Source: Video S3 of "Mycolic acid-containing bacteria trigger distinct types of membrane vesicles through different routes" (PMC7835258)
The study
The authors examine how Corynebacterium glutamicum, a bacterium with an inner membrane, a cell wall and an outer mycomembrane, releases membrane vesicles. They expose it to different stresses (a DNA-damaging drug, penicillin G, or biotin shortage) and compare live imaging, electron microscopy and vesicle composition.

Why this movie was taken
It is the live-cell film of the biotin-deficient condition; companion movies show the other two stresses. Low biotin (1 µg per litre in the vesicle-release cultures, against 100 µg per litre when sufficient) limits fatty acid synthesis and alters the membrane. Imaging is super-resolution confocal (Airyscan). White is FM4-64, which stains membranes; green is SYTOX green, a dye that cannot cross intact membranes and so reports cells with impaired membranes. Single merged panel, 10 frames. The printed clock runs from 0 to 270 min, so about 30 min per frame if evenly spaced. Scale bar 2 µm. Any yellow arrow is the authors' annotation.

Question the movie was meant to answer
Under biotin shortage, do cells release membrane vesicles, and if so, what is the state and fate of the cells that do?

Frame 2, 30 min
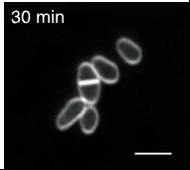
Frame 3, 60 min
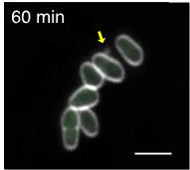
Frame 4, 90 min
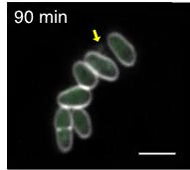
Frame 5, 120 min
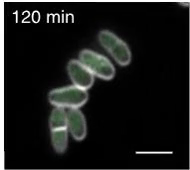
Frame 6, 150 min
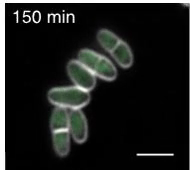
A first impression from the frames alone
Membrane material appears beside a subpolar region of a closed, growing rod, away from its later division plane. Seen: faint FM4-64 material is absent at 30 min, marked by the authors at 60 and 90 min, then reduced to haze. The rod keeps a closed outline, later builds a septum about half a micrometre from the site, and divides. Known: corynebacteria insert new wall near their poles. Inference: release may occur where a young, lipid-poor mycomembrane is being laid over the polar growth zone, without lysis. It also appears in the interval when the adjacent septate cell snaps and growth starts, so mechanical jostling or the onset of growth could be the trigger. The isolated rod, which lies close by, could be the source instead.

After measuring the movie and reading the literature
Marked vesicle beside a growing, dividing rod
In the one event filmed, a faint speck of membrane appears beside a biotin-starved bacterium that keeps growing and divides; it is the vesicle the authors marked, and their own counts do not favour the idea that such vesicles come mainly from the growing ends.

What could not be tested comes first. There is one event, on one rod, in the only biotin-deficient movie, at 30-min intervals and with no marker for mycomembrane or growth zone. Repetition, mechanism and trigger are therefore untested.

The observation itself holds. At 60 min FM4-64 signal stands just outside the arrowed rod, a quarter of its length from the outer pole: 76, against 16 at the same place at 30 min. It exceeds its flank's median by 50, against 2-7 on three clean flanks in the same frame. It is a nub continuous with the envelope, half as far from this rod as from the isolated one. At 90 min it is weaker: its excess of 18 is no larger than the 17 on the isolated rod's inner flank, so that frame rests on position and appearance. By 120 min no distinct speck remains. The site is 0.45 µm from the pole tip and 0.5-0.6 µm from the later septum; the rod grows from 1.5 to 2.9 µm and divides. SYTOX rises in it as in its neighbours, though it is among the greenest, so "not lysed" is shown and "impermeable" is not.

None of this is new. It is the vesicle arrowed in Figure 2H, and the paper reports that over 80% of such cells (n = 14) grew and divided.

The interpretation, release where young mycomembrane is laid over the polar growth zone, is not supported. Only about a third of biotin-deficient events are polar, with wide scatter over five fields and no event number given, against nearly all under penicillin (Fig S9A). On rods this short the caps span roughly half the length, my estimate, so a third is no enrichment. Electron microscopy shows vesicles over caps and sidewalls (Fig S5B), and wall labelling shows no obvious polar restriction. The authors tie sites to local envelope protrusions. Polar assembly of mycomembrane proteins is known but does not locate vesicle release.

Best explanation (about 70%): a bleb from this rod's envelope with no special tie to the growth zone. Its mycomembrane identity is inferred from bulk data, including loss of induction in a mutant lacking that membrane (Fig S20). This event sits at the cap border and does not itself favour pole or sidewall. A narrow subpolar band is not excluded, but one speck is no evidence for it. Three automated screens failed or gave no support. Two record points: the final frame reads 270 min in the movie and 300 in Figure 2H, and low-biotin imaging pads held 0.1 µg/L.

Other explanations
Exclusive shares, with the main explanation at 70%.
1. Release tied to the subpolar growth zone (the reader's idea), about 8%. For: site close to the cap border; mycomembrane proteins are assembled at polar zones in this species. Against: about 33% polar under low biotin versus about 98% under penicillin. On a rod this short the two caps span roughly half the length (my estimate), so one third is no enrichment. SEM vesicles are scattered. HADA in low biotin shows no obvious polar restriction. Not excluded: S9A does not score a narrow subpolar band.
2. Mechanical trigger from the snapping neighbour, about 4%. For: same 30-min interval. Against: the mark is on the flank away from that cell; order cannot be resolved.
3. Isolated rod as source, about 5%. Against: twice as far, with a trough of 17-22 between.
4. Drifting debris or out-of-focus membrane, about 10%. For: it loosens by 90 min and is lost by 120. Against: continuity with the envelope at 60 min.
5. Compression noise at the arrow, about 3%. For: colour blocks around it. Against: the speck is faintly visible in Fig 2H.

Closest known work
PMC7835258 (source, opened): nearest; same event, marked and described, with pole versus non-pole counts. Left as new: only an untested question, whether non-polar vesicles cluster in a narrow subpolar band.
PMC13643282 (passages read): mycomembrane proteins PorH and ProtX assembled at polar growth zones in C. glutamicum; no vesicle sites in the passages returned.
PMC10269601 (passages read): C. glutamicum vesicles presumed to form by mycomembrane blebbing; no release site there.
PMC8027190 (passages read): Dietzia mycomembrane protrusions by TEM; other genus, fixed cells, low iron.
PMC7901474 (passages read): live imaging of vesicles released at the division plane in Dinoroseobacter shibae; different envelope, different site.
PMC12021427 (keyword passages): nothing on vesicles there.

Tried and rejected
Blur-based halo model: masked the wrong cells, discarded. Contour-ring screen: sampled the membrane itself in this movie; z-scores not used, although it picked up a known polar blob in the penicillin movie. Blind radial screen: dominated by cell junctions, did not list the marked site among its top hits, so it gives no support. There is no unbiased whole-movie false-positive rate; hand-chosen free flanks replace it. They support 60 min and do not by themselves support 90 min. Colour-difference maxima across movies are not comparable because green saturates to white.

